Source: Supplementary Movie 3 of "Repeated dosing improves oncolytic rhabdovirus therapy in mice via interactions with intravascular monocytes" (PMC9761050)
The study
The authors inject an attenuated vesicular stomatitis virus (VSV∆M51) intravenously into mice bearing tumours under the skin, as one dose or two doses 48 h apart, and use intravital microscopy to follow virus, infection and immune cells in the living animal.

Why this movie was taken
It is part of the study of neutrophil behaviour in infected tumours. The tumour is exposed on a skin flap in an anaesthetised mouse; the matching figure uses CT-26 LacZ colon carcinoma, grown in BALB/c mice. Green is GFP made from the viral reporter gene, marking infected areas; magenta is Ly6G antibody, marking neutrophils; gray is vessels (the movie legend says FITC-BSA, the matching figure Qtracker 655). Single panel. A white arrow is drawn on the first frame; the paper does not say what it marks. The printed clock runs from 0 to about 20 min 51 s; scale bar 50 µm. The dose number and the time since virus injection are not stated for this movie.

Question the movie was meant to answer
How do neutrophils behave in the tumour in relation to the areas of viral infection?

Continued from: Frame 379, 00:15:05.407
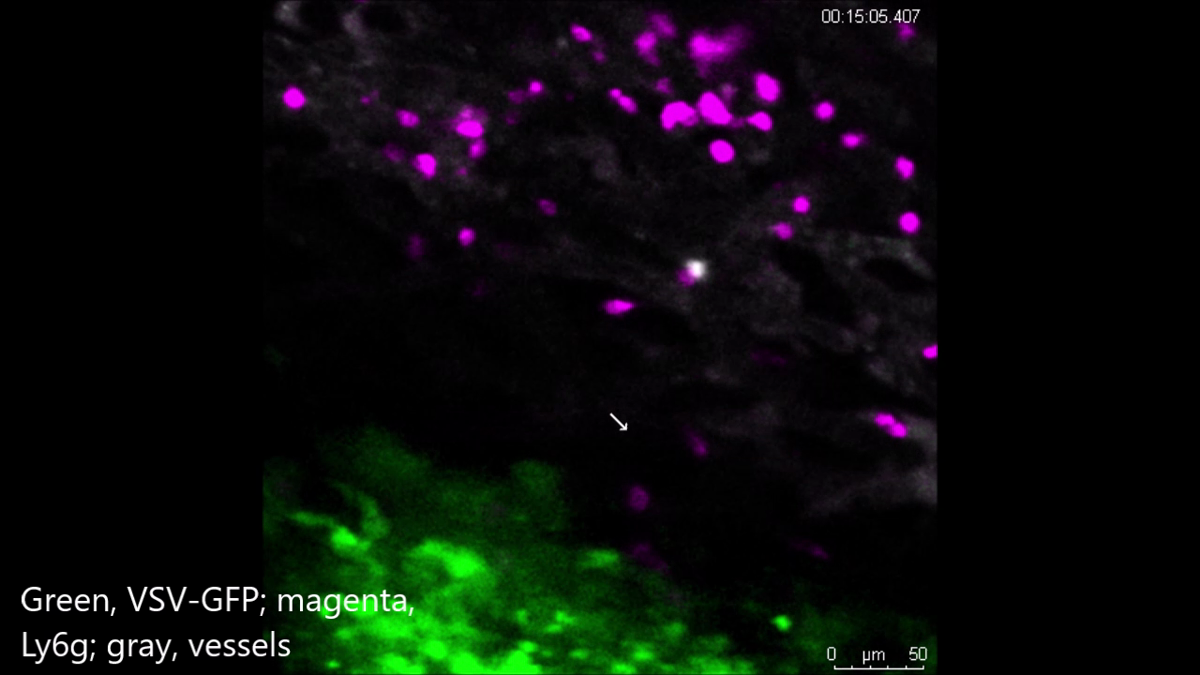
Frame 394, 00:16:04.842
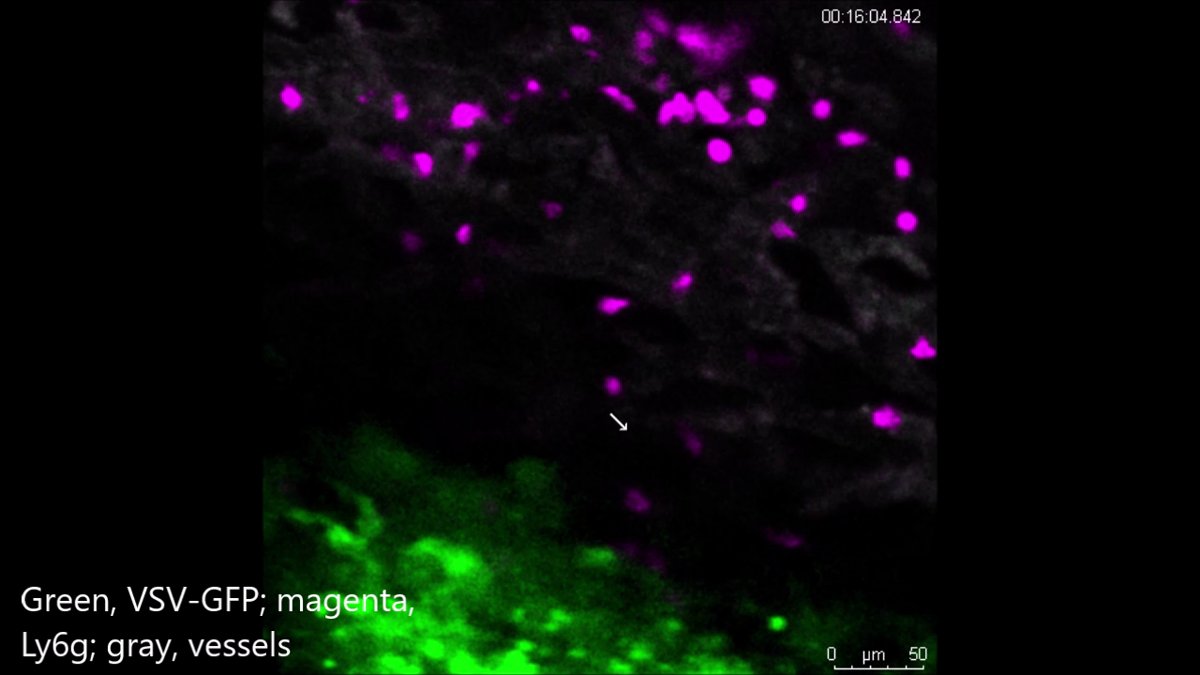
A neutrophil has turned up in the sparse strip itself, probably delivered by blood rather than by crawling. It is absent at 15:52 and present at 16:04, more than 40 µm from the nearest bright neutrophil, too far to crawl in 12 s. A small perfused vessel may therefore run through the strip, although tracer is barely visible there and a rise from another depth remains possible.

The bright tracer-positive body is gone by 15:17, but the neutrophil beside it stays, brightening and elongating. The moving body was thus probably blood-borne, with the neutrophil held firmly nearby. The lead cell at the strip's edge remains stopped.

At the infection, the partner from the border pair now lies on the GFP edge and begins to stretch along it, shifting only a few micrometres. The nearer border cell mostly changes shape, and the outlying neutrophil crawls about 12 µm parallel to the margin. The neutrophil that crossed into the diffuse GFP earlier stays parked there. In the vascularised zone, two Ly6G-positive bodies appear for a single frame each (15:41 and 15:52), fitting passage in flow. The cluster holds and the GFP outline is unchanged.

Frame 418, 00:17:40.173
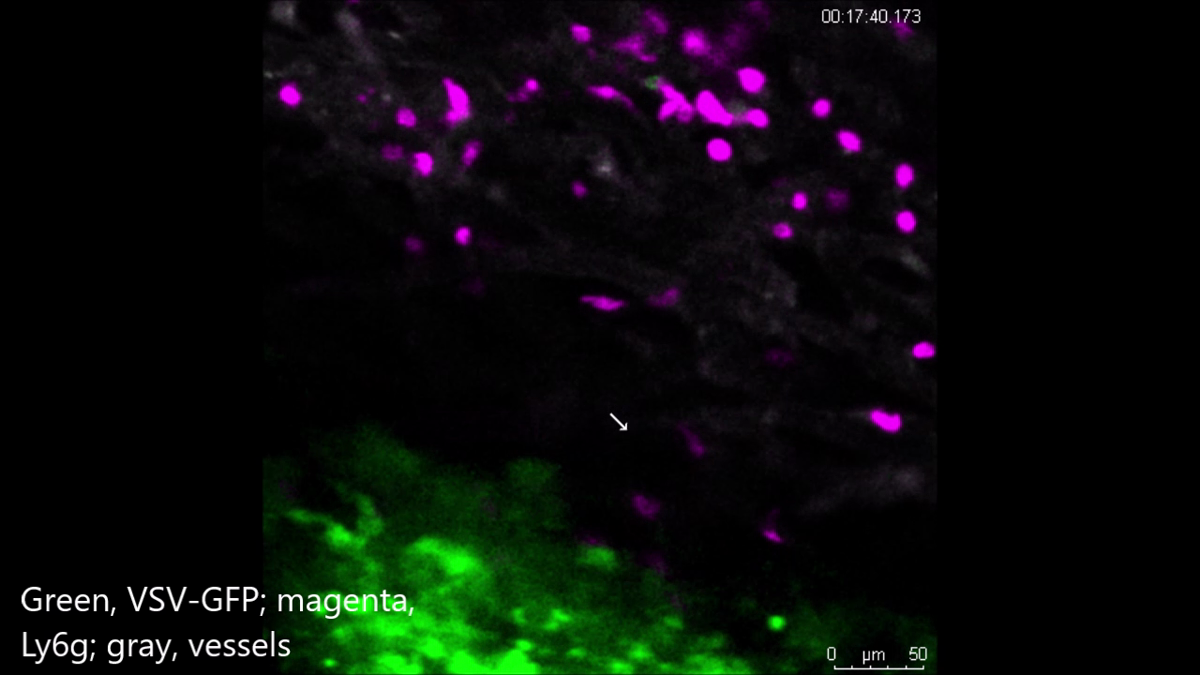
A neutrophil from the border is now crawling along the infected edge itself. The former partner travels about 21 µm, pressing along a single bright GFP-positive body before slowing beside it. From there on its path almost exactly overlies the one taken about 16 minutes earlier by the faint neutrophil that went inside, which favours a shared route such as a matrix cleft or vessel, although a lasting chemokine gradient could also hold them to it. The outlying neutrophil turns and edges about 10 µm away from the GFP.

The neutrophil in the sparse strip is gone by 16:16, so it passed through the focal plane rather than settling there; flow remains the likeliest explanation. Other Ly6G-positive bodies appear for only one frame each at 16:52, 17:04 and 17:16. In the vascularised zone, one dim cell fades by 16:52 and another appears about 18 µm away at 17:04 and stays, consistent with release and new capture, or with one cell shifting.

At the strip's edge, the lead cell stretches to roughly 23 µm but shifts only about 5 µm. The neutrophil behind it closes about 13 µm on it and dims, again suggesting a shared track parallel to the infection. One rounded cell elongates by 16:52, and some cluster cells change shape without dispersing, as expected of attached, actively probing cells. The GFP outline is unchanged.

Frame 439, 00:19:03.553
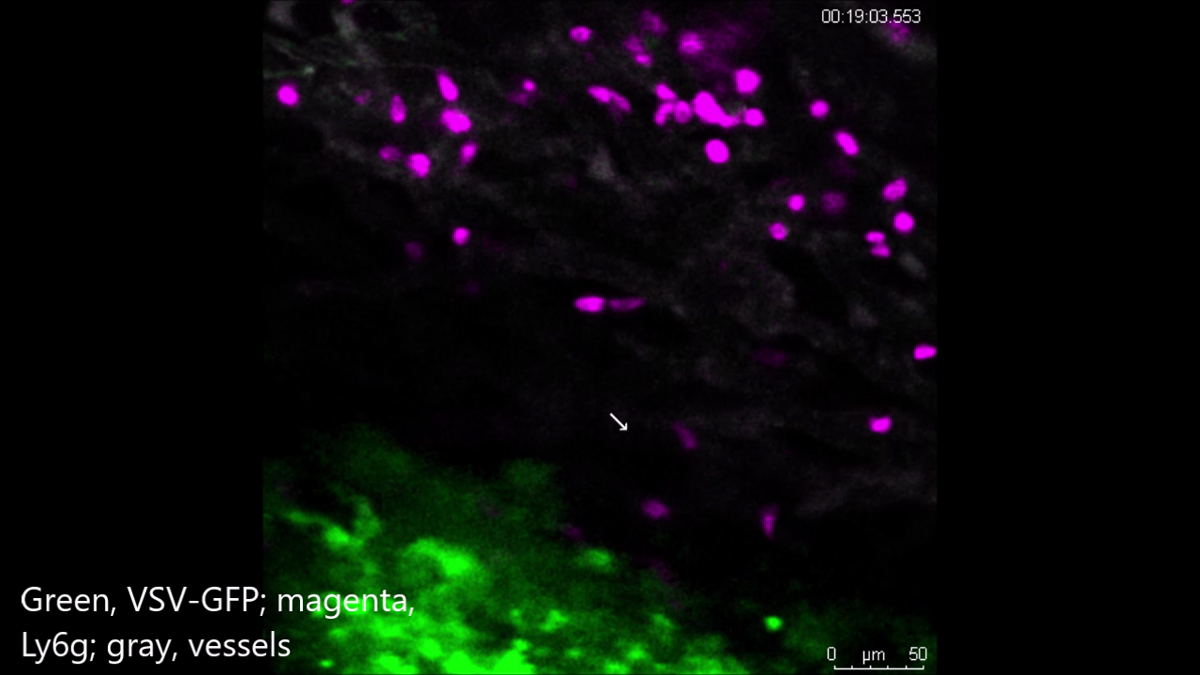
Neutrophils are following one another along the strip's edge, while another follows an earlier cell's route toward the infected tissue. At the strip, the trailing cell stretches thin and crawls about 20 µm along the leader's line, until the two nearly touch; the leader advances only about 7 µm and thickens. This strengthens the shared-track reading, though the follower could also be responding to signals from the leader. Their path stays parallel to the infection.

At the infection, the former border partner rests beside the bright GFP-positive body until about 18:16, then crawls on, about 11 µm in all, to the rim of the diffuse GFP. It still keeps to the line taken by the neutrophil that entered earlier. The nearer border cell drifts about 9 µm without approaching, and the outlying one moves about 7 µm away from GFP, so border neutrophils do not share one direction.

In the vascularised zone, a neutrophil appears by 18:15 and holds position, and by 19:03 a second lies against it, fitting capture from flow at a favourable site. A nearby long-arrested cell elongates and shifts about 9 µm. The bright elongated signal first seen after 13:18 resolves into two bodies, so it was probably two adjoining neutrophils, although thin fibres newly visible nearby hint at a small depth change. The GFP outline is unchanged.

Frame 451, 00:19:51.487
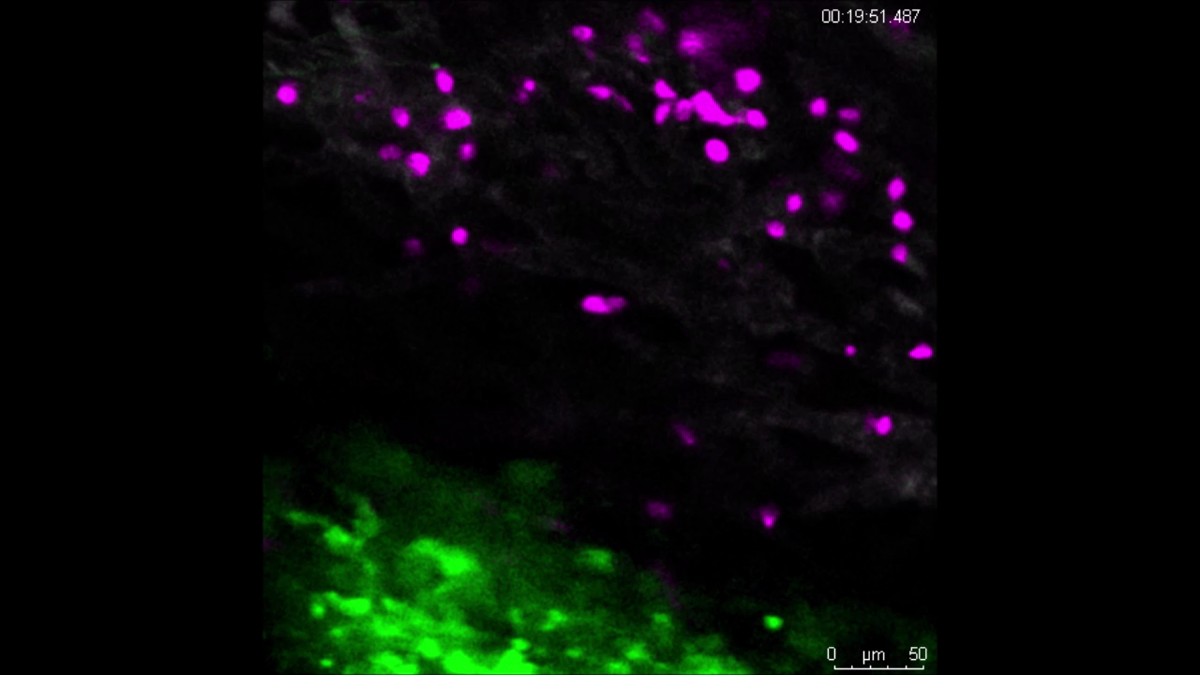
A border neutrophil is now crossing into the diffuse infected margin, while the pair at the edge of the sparse strip has met and stopped. The former border partner elongates and crawls about 10 µm inward, so that its Ly6G signal overlaps the GFP by several micrometres. It has come from clearly uninfected tissue tens of micrometres away, which makes entry likely, although a single plane cannot exclude passage above or below.

At the strip, the follower closes the gap by about 19:27, then pulls in its trailing end, so the pair shortens from nearly 40 to about 25 µm while the leader gains no ground. A follower contracting behind a stalled leader fits a confined shared track, although adhesion or signalling between the cells could also hold them together. Neither turns toward the infection.

In the vascularised zone, the close pair of small neutrophils becomes a single body by 19:27. That body then shifts about 8 µm within 12 s and settles near two arrested cells, so brief rolling is more likely than crawling. Another neutrophil appears by 19:27 and stays, as expected of new capture. A long-arrested elongated cell rounds up nearby. The remaining border neutrophils mostly change shape in place, and the GFP outline is unchanged.

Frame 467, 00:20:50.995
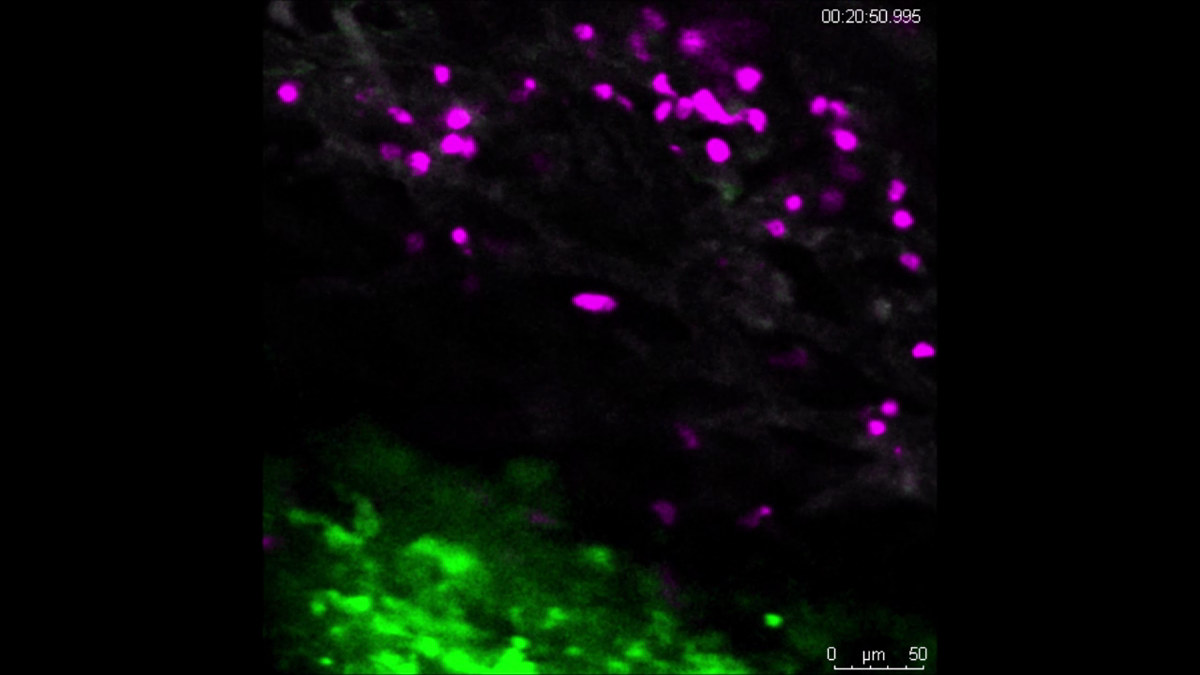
The border neutrophil goes deeper into the infected margin as the movie ends, while capture continues in the vascularised tissue. It crawls about 11 µm more and lies roughly 15 µm inside the diffuse GFP, having started about 50 µm outside. It still retraces the earlier entrant's path, now for about 50 µm. The other border neutrophils mainly change shape. At the strip's edge, the joined pair resumes a slow slide of about 4 µm along its old line, so its stop was temporary.

One Ly6G-positive body overlaps an arrested cell only at 20:15, probably in passage. By 20:50 a bright neutrophil has appeared about 15 µm away, against a smaller cell. Another appears by 20:27 near a separate arrested cell and stays. Repeated arrival at occupied sites suggests locally adhesive vessel wall or narrow vessels that trap cells. A faint patch in the GFP channel persists from 20:27 near the cluster, probably carried material or tracer rather than new infection.

Over 21 minutes, resolved neutrophils in the vascularised zone rise from about 23 to 33, which fits net capture from blood, although small depth changes may add to it. Few move on: two apparently enter the diffuse GFP, and there is no mass entry into the dense infection. GFP dims by about a fifth without changing outline; longer-term recruitment remains untested here.

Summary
VSV∆M51 drives GFP expression in infected tumour tissue, and such tissue typically releases signals that make vessels adhesive and guide neutrophils. Here GFP stayed confined to essentially the same zone for 21 minutes, as expected when viral spread takes hours; it dimmed by about a fifth, which bleaching or a small depth change could explain. Most neutrophils lay in the tracer-bearing tissue, tens of micrometres from the infection, and largely held position while changing shape. Others appeared or vanished between frames, probably through capture, release or passage in blood. Gains outran losses: resolved neutrophils there rose from about 23 to 33, although movement in depth could contribute. Near the infection a few crawled in a stop-and-go pattern. A faint one crawled along the GFP edge and into its diffuse margin by about 7:30, then stopped. A border neutrophil that began about 50 µm outside reached the edge by 15:05–16:04, crawled along it, and lay roughly 15 µm inside by 20:50. Others ran parallel to the infection or away from it, including a pair that joined at the strip's edge.

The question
The movie answers partly. Its own title card says neutrophils migrate into infection foci; a few tracks fit that, but most neutrophils stay in vascularised tissue. Follow the border pair from 9:31 to 15:05, then the dimmer cell from 16:04 to 20:50 as it enters the diffuse GFP. The faint earlier entrant shows between 2:34 and 7:32. Movement is not one-way: another Ly6G-positive body inside the margin travels along it toward its outer rim, and an outlying neutrophil moves away. Entry is apparent rather than proven, since in one plane these cells could lie above or below infected cells. Without an uninfected tumour, other doses or longer imaging, the movie cannot show that infection causes this behaviour.

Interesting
1. Two neutrophils took almost the same path, within about 2 µm over some 50 µm, into the diffuse GFP about 16 minutes apart (0:23–5:33 and 16:52–20:50), and another pair travelled in line at the strip (13:42–20:50). A matrix cleft or vessel could guide them. So could attractants: neutrophils can follow pioneer cells through LTB4, and interstitial neutrophils are generally thought not to need fixed tissue paths (PMC9038224). I am fairly sure of the shared route, unsure of its cause. Collagen imaging in z-stacks, and LTB4 receptor blockade, would separate these.

2. Neutrophils near the infection carry dimmer Ly6G signal, and tracer is scarce there (0:00, 20:50). They may be extravasated cells poorly reached by antibody in underperfused tissue; in other work, VSV infection of tumour vessels led to neutrophil-dependent microclots (reviewed in PMC7570176). Greater depth is equally plausible. Confidence is low. A neutrophil reporter mouse, an endothelial label and z-stacks, with tracer flow measured before and after virus, would test this.

3. Neutrophils accumulated in the vascularised zone, and new ones repeatedly settled beside arrested ones (19:03–20:50), suggesting adhesive endothelium, narrow vessels or neutrophil-neutrophil adhesion; surgery on the skin flap could also contribute. Confidence is moderate for the gain, low for mechanism. Faster volumetric imaging with a vessel-wall label, comparing arrivals with random placement and blocking integrins or selectins, would test it.

